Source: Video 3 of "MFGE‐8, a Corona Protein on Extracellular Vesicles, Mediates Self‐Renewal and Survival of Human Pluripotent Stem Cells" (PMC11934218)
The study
The authors grow human pluripotent stem cells without feeder cells or serum and test what the vesicles and proteins they secrete, including the secreted glycoprotein MFGE-8, do in these cultures.

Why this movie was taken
It is one of three time-lapse films of the human embryonic stem cell line BG01, grown as colonies on Matrigel in mTeSR medium. Here the medium should contain 5 µg/ml of an antibody that neutralises MFGE-8 activity; the companion films show untreated cells and cells given 5 µg/ml normal mouse IgG. Which of the three this file is was inferred, not printed. Single-panel bright-field images in grey, from a JuLI Br live-cell imager; no fluorescent marker. Treatment and filming cover 48 h. The frame interval and scale are not given, and no clock or scale bar is visible. Many frames are repeats: about 87 of 522 are distinct.

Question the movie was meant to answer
How do the number, shape and condition of the stem cells and their colonies compare with controls over 48 h when MFGE-8 activity is blocked?

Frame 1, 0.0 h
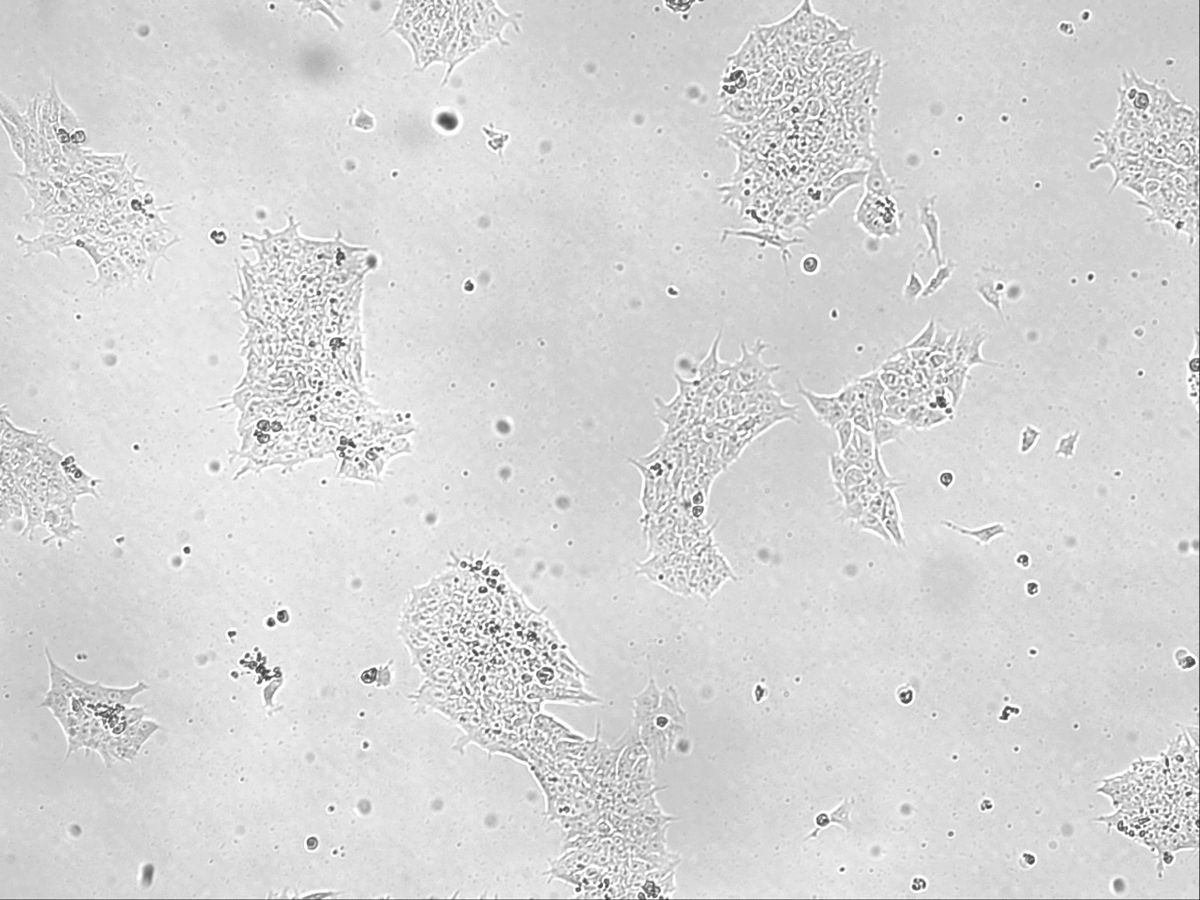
Human embryonic stem cells grow here as flat epithelial colonies. Integrins hold them to the laminin-rich Matrigel, E-cadherin joins neighbours, and FGF2 and TGF-β signalling from mTeSR is known to keep them pluripotent. Adhesion also supports survival, since these cells often die when isolated. They secrete MFGE-8, which in other systems binds αv integrins through an RGD motif and phosphatidylserine on vesicles or dying cells through its C-domains. It could therefore support adhesion and survival signalling, or tether vesicles and apoptotic cells to living ones. If this is the antibody film, as inferred, blocking MFGE-8 asks whether the colonies depend on it.

At the start the colonies are attached and spread, with cells packed closely in their interiors. Their irregular, elongated outlines probably reflect clump passaging and recent attachment. Edge cells extend pointed protrusions onto the bare matrix, so they are gripping and probably exploring it, and the borders are not yet smooth and compact. A few spindle-shaped or angular single cells lie between colonies. Dark, rounded cells and clusters sit on colonies and in the gaps; most are probably dead or detaching, though some could be mitotic. Some death is usual after passaging, so this is the baseline, not evidence of an antibody effect.

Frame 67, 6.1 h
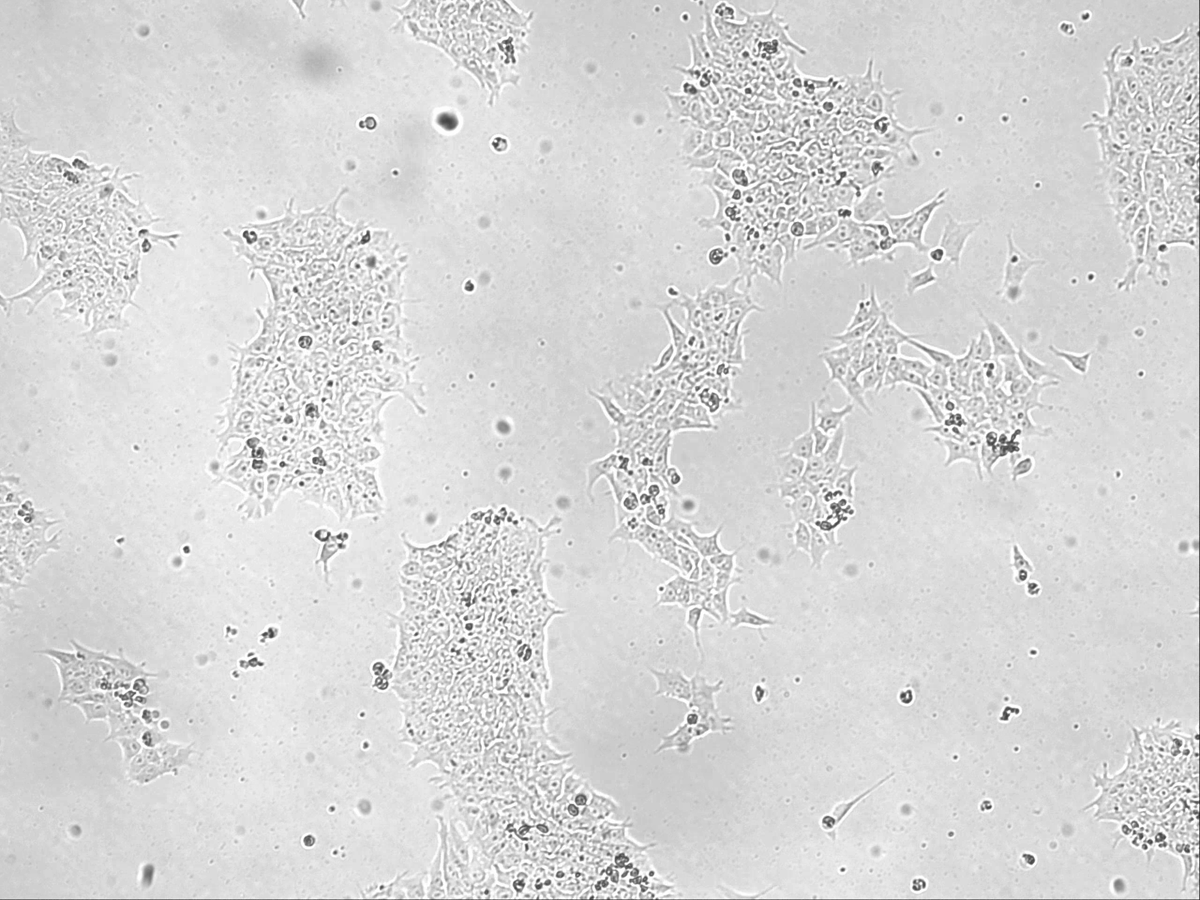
The colonies are behaving as motile, contractile sheets: edge cells pull on the matrix while cell-cell junctions transmit or yield to that tension, probably through actomyosin. The large upper colony spreads, and the broad lower one straightens and widens. By contrast, the forked colony thins at its bend and separates into two pieces, and a small group breaks away from the lower colony by about 3 h. Fragmentation and spreading therefore occur side by side; edges stay spiky, without compacting. Six hours is short for much proliferation, so larger area probably reflects mainly spreading.

One isolated living cell crawls toward the rectangular colony, carrying several rounded, probably dead cells from a debris clump. This shows firm attachment between them, but not engulfment. MFGE-8 could form such a bridge; if it is blocked here, residual activity or other adhesion must suffice. Rounded cells also remain on colonies, yet the sheets beneath stay attached, so there is no general collapse.

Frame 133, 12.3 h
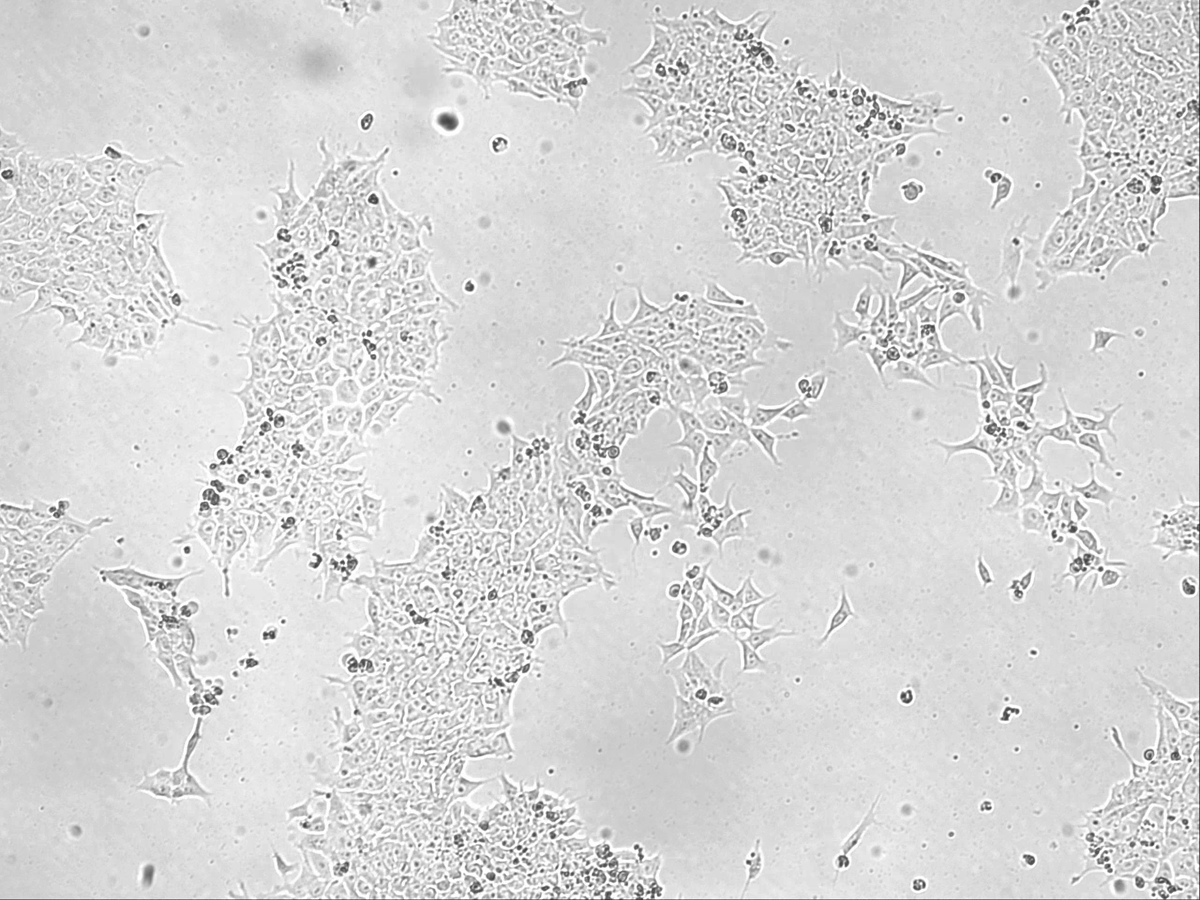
The colonies are now exchanging cells as they migrate, with junctions forming and failing within an hour or two. The two pieces of the forked colony touch by 6.7 h, part by 7.3 h and are linked again by a thin process by 7.8 h, so their separation was reversible, but the arch then breaks up. Its inner limb joins the central colony and its apex reaches the large upper one by about 11 h, while the outer limb loosens into a network of spiky cells. The central colony also meets the broad lower colony. Contact probably lets E-cadherin junctions form, whereas in thin strands edge traction outweighs the few junctions available. The small lower-left colony shows this, stretching until a thin bridge links its two ends.

The cell carrying rounded cells reaches the rectangular colony by about 8 h, and its cargo stays at that edge. Clumps on bare matrix hardly move, so living cells are doing the transport. Interior cells of the rectangular colony look broader, suggesting flattening under tension. In the two companion films, probably untreated and IgG, colonies at the matching frame are still packed tightly and their rounded-cell area has not risen, whereas here it has doubled. Loosening and death therefore already exceed the controls, though one field per film cannot prove the cause.

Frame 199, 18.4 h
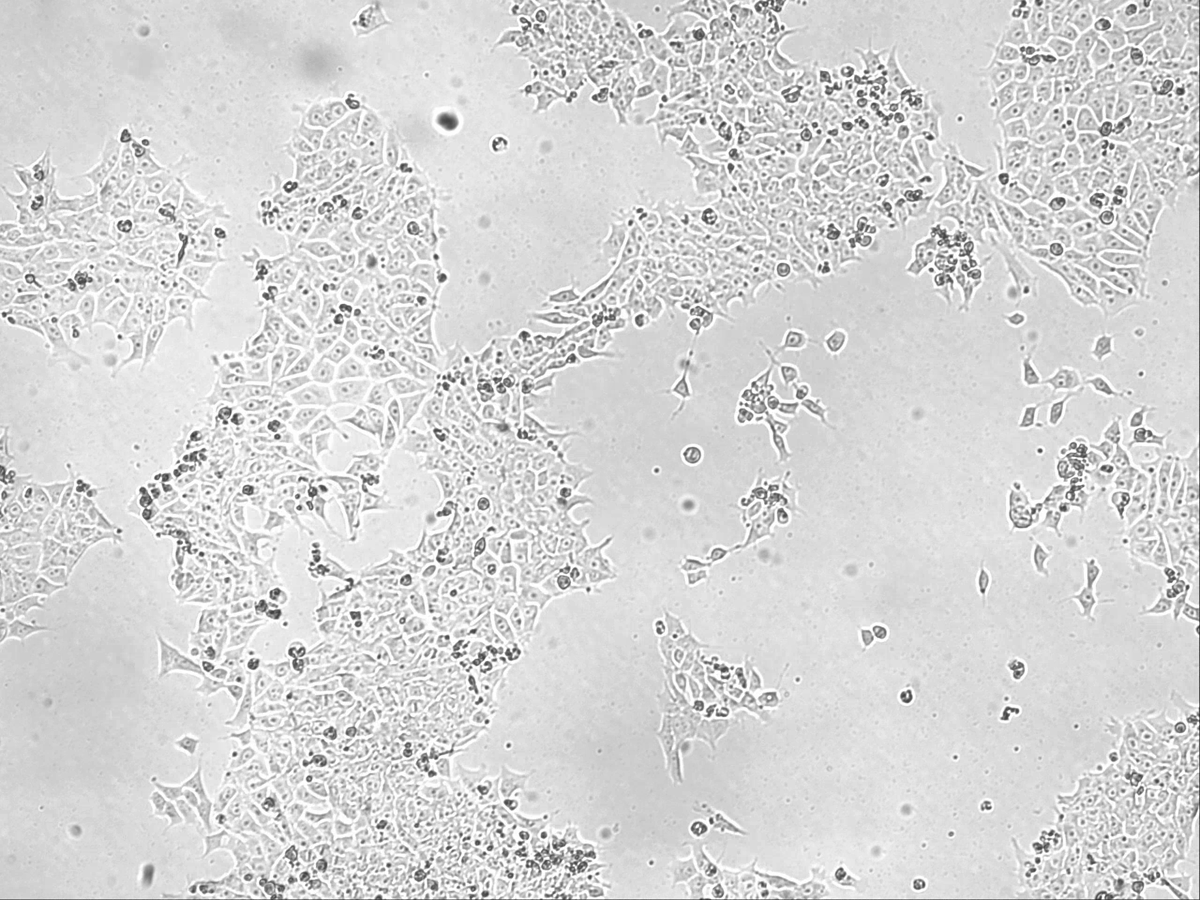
The colonies are now fusing into a near-continuous sheet, so merging outpaces the fragmentation that marked the previous hours. The small top colony joins the large upper one by about 14–15 h, and the central colony extends to meet that sheet by about 16 h. The rectangular colony, after taking in the lower-left group, touches the central colony around 16 h and the broad lower colony by about 17 h, enclosing bare matrix. Spiky cells bordering this gap are still crawling, so closure is incomplete. Probably, edge traction brings cells together and new E-cadherin contacts hold them.

The arch's inner limb fares differently: it pulls off the central colony again by about 14–15 h and contracts into two small clumps crowded with rounded cells, so that join was reversible. Much of the outer limb reaches the colony beside it. Losing neighbours may favour death, although clumping also concentrates old debris. Cells in the rectangular and far-right colonies look broader, with distinct borders, suggesting spreading under tension. At the matching frame the probable control colonies are still tightly packed. Rounded-cell area here is about three times its starting value and nearly unchanged there. Attachment persists, but cell spreading and death have already diverged from the controls.

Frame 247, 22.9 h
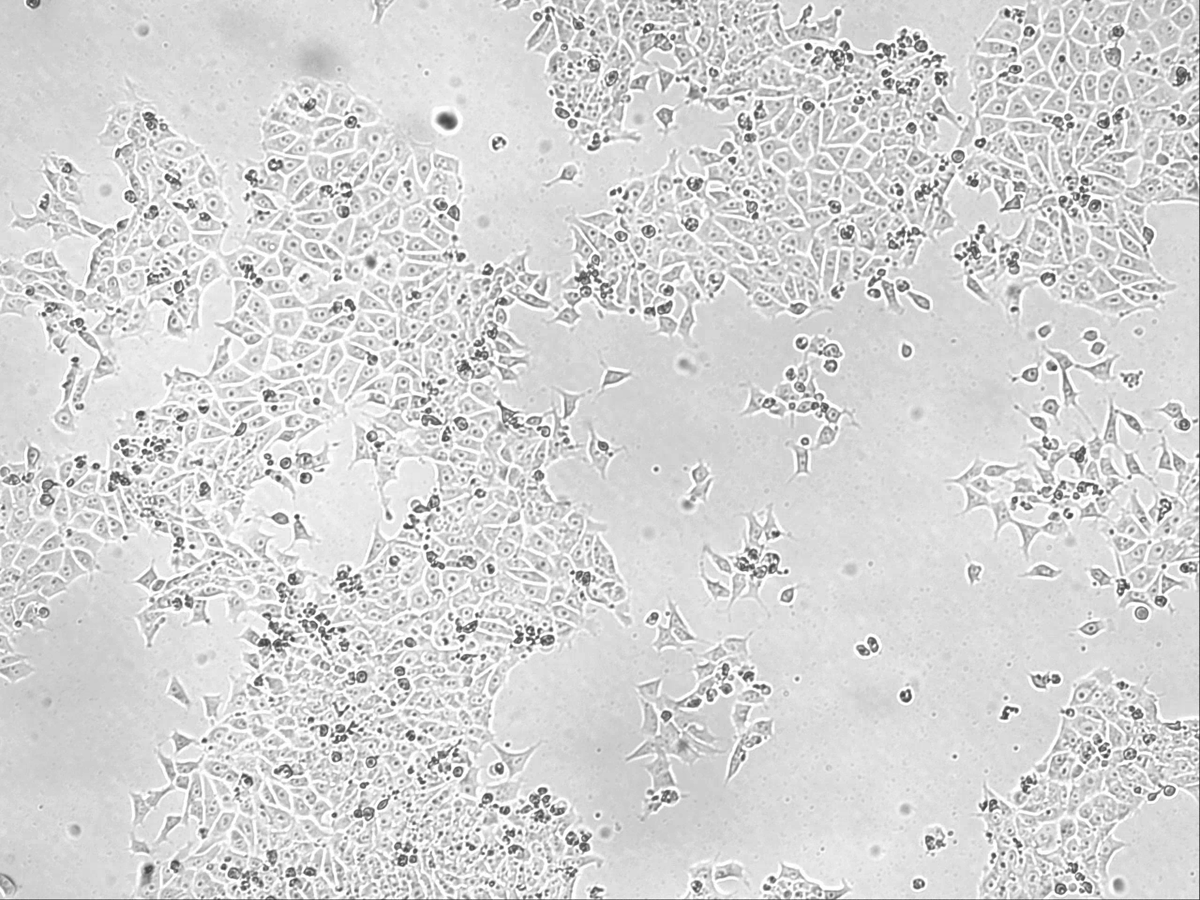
The sheet is remodelling under tension, gaining some contacts and losing others. The colony at the left margin meets the rectangular colony by about 20.7–21.4 h, and the large upper sheet reaches the far-right colony, at least locally. However, the central colony's link to the upper sheet narrows and parts, or nearly parts, between 22.1 and 22.9 h, so fusion there was reversible. Probably, opposing traction overcame the few junctions in that strand.

The enclosed gap stays open. The cell strand crossing it thins to a taut thread by about 21 h and gives way between 22.3 and 22.9 h, leaving one part drawn back to the left and one hanging from the upper edge, with elongated cells fanning there. This suggests contractile tension, perhaps from actomyosin, opposing inward crawling. Rounded cells gather where sheets converge, probably carried by living cells.

The upper-left colony and small islands loosen into spiky networks. One arch remnant also rounds up, then re-spreads, so clumping need not mean death. Upper-sheet cells now look broader too, suggesting flattening. Attachment persists, but the probable control sheets at this stage stay compact and fuse without such tearing, so the weak cohesion is specific to this culture.

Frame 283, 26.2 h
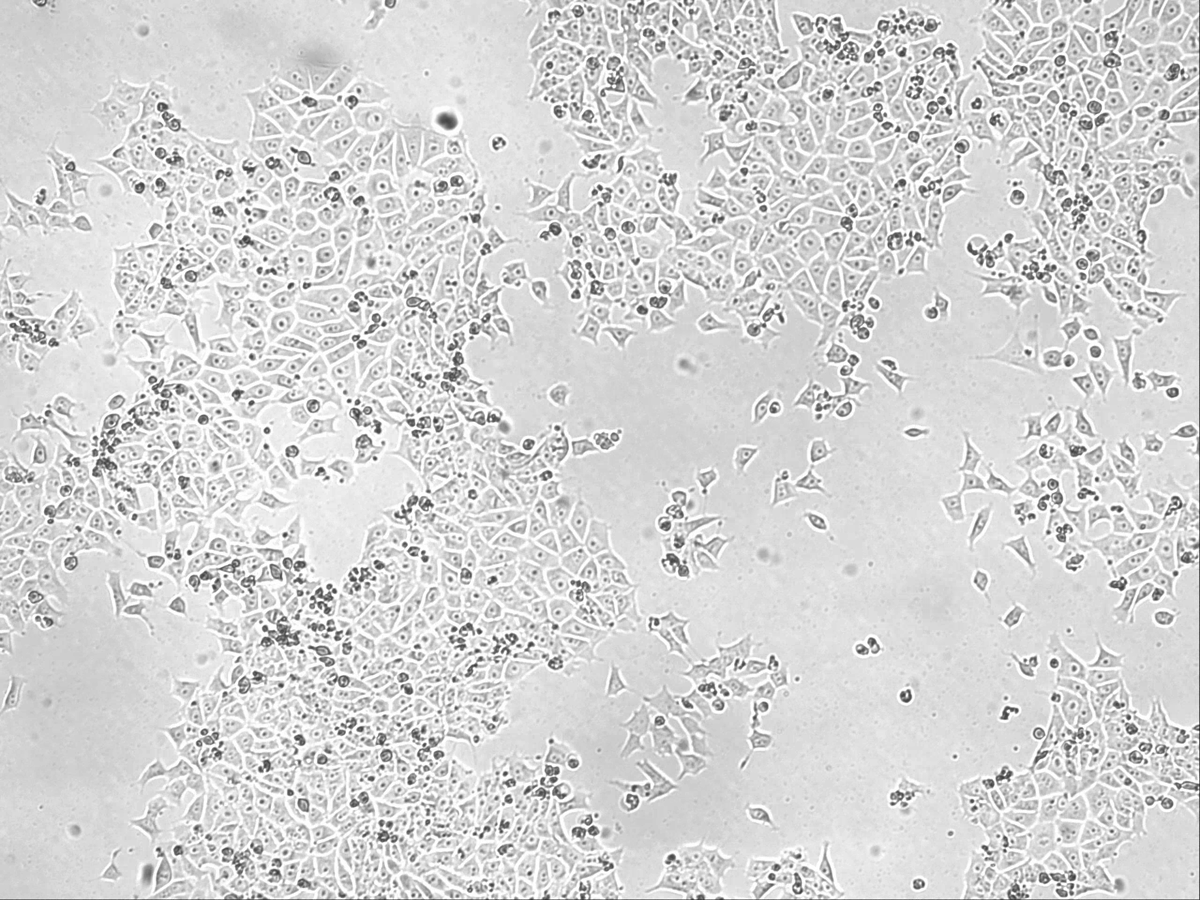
The sheet is now consolidating by closing its internal gaps, while cells at its periphery disperse. The upper-left colony closes most of the cleft separating it from the larger neighbouring sheet, leaving only small slits by about 25–26 h; probably, cells crawl in from both sides and form E-cadherin junctions. The large enclosed gap narrows more slowly. Its dangling strand retracts to the upper edge by about 24 h, and scattered cells crawl into its left side, so crawling is gaining on tension, though incompletely.

Outside the sheet, the upper arch remnant opens into single cells, some nearing the upper sheet. The one below contracts into a compact clump by about 24.6 h and partly re-spreads by 26.2 h, again showing that rounding up is not necessarily death. Islands at the left margin separate from the upper-left colony, whose stretched links fail.

Proliferation may contribute to coverage, now about 70% of the field, but much of the gain is cell flattening, and divisions cannot be counted. Rounded cells have meanwhile increased steadily to about five times their starting area, against about 1.4 times in the probable controls. Death or shedding is therefore already rising, even though the sheets beneath stay attached.

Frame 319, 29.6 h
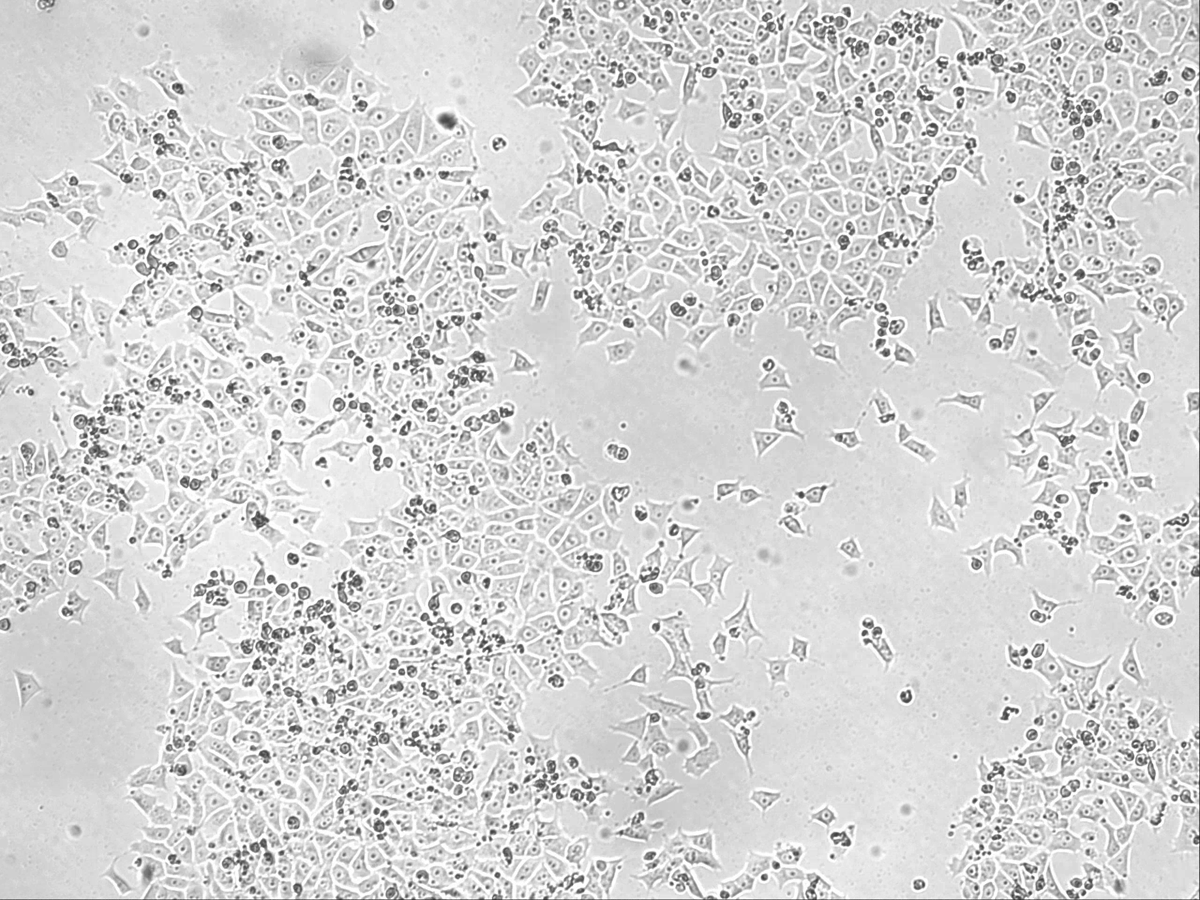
The sheet is again losing junctions along its seams while its edges advance, so the consolidation I described at 26.2 h was only partial. Cells from the lower colony fill the narrow lower end of the enclosed gap. To its lower left, the cells joining the rectangular and lower colonies stretch out, thin and separate between about 27.3 and 29.0 h, opening the gap to bare matrix outside. The stretching beforehand suggests that opposing traction overcame E-cadherin contacts, probably helped by few cells sharing the load. Rounded cells line the torn lower edge; some may be living cells that lost their grip, others dead. The upper-left cleft also reopens partly.

Elsewhere, the clump below the upper sheet and the upper arch remnant disperse into spindle-shaped or angular cells, some reaching the central colony's edge. The large left colony nearly meets the upper sheet. Cells therefore still adhere to and crawl on Matrigel, while cohesion weakens and rounded cells keep accumulating. The probable control sheets are advancing at this stage with smooth edges and no seam tearing, so the weak cohesion is not simply what these cells do after 30 h in culture.

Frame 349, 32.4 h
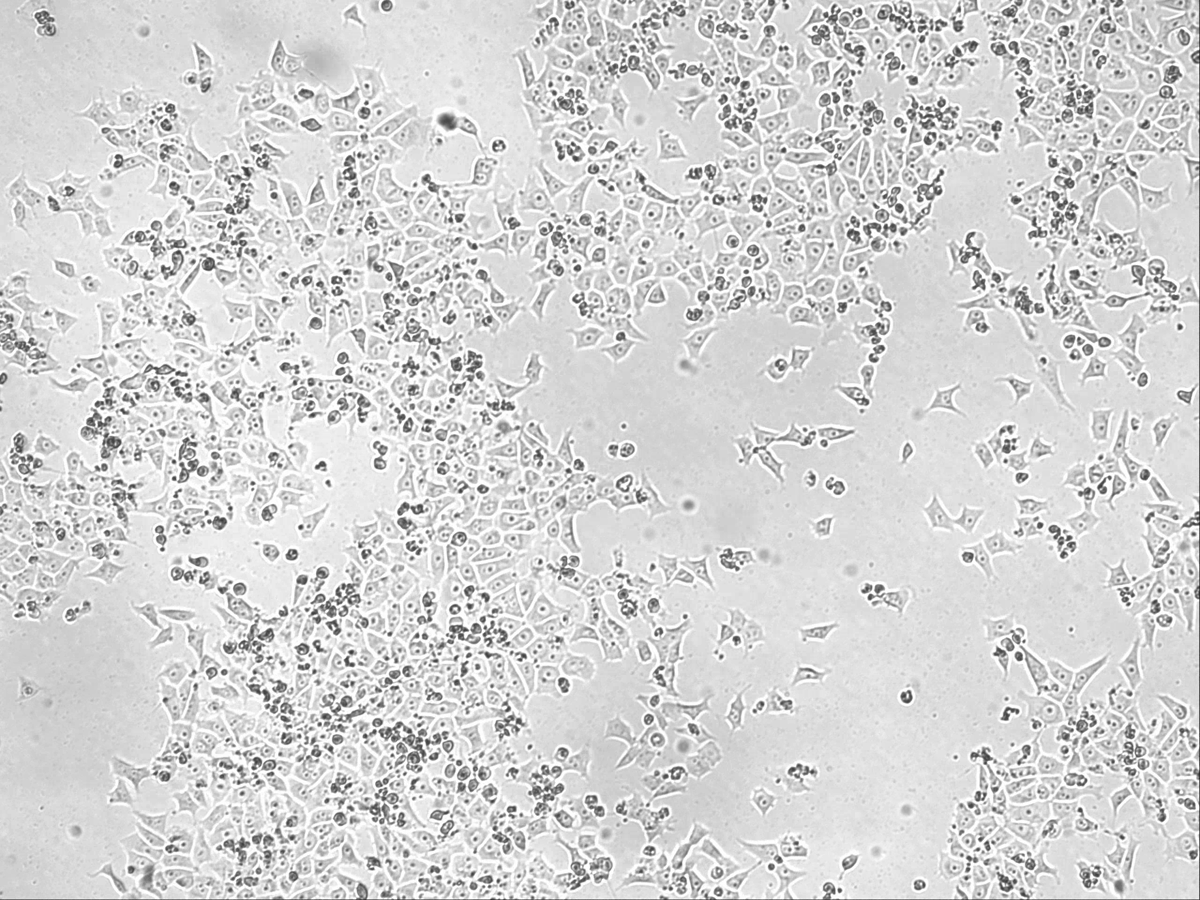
The colonies are now losing cohesion faster than they repair it, and rounded cells go on accumulating within the sheets. The rectangular colony, whose broad cells were still joined at 29.6 h, loosens along its lower edge. Cells there shorten or turn spindle-shaped and draw back, so by about 31.4–32.4 h the enclosed gap is wider and opens broadly onto bare matrix. Actomyosin contraction probably outpulls the remaining E-cadherin junctions. Cells also separate along the top of the upper-left colony, and holes enlarge in the far-right one.

Fusion continues elsewhere: the large left colony joins the upper sheet by about 31 h, and a few single cells below that sheet gather into a short chain. Attached area peaks here, at about 74% of the field.

Dark rounded cells now cover about seven times their starting area. Crowding of old debris or mitosis may contribute, but rising death or detachment is the likelier reading. In the probable untreated and IgG films, rounded-cell area at the matching frame is only about 1.4 times its start and sheets are still spreading. Time in culture, filming or ordinary nutrient depletion alone therefore explains this poorly, if the cultures were handled alike; MFGE-8 blockade becomes the leading, though unproven, explanation.

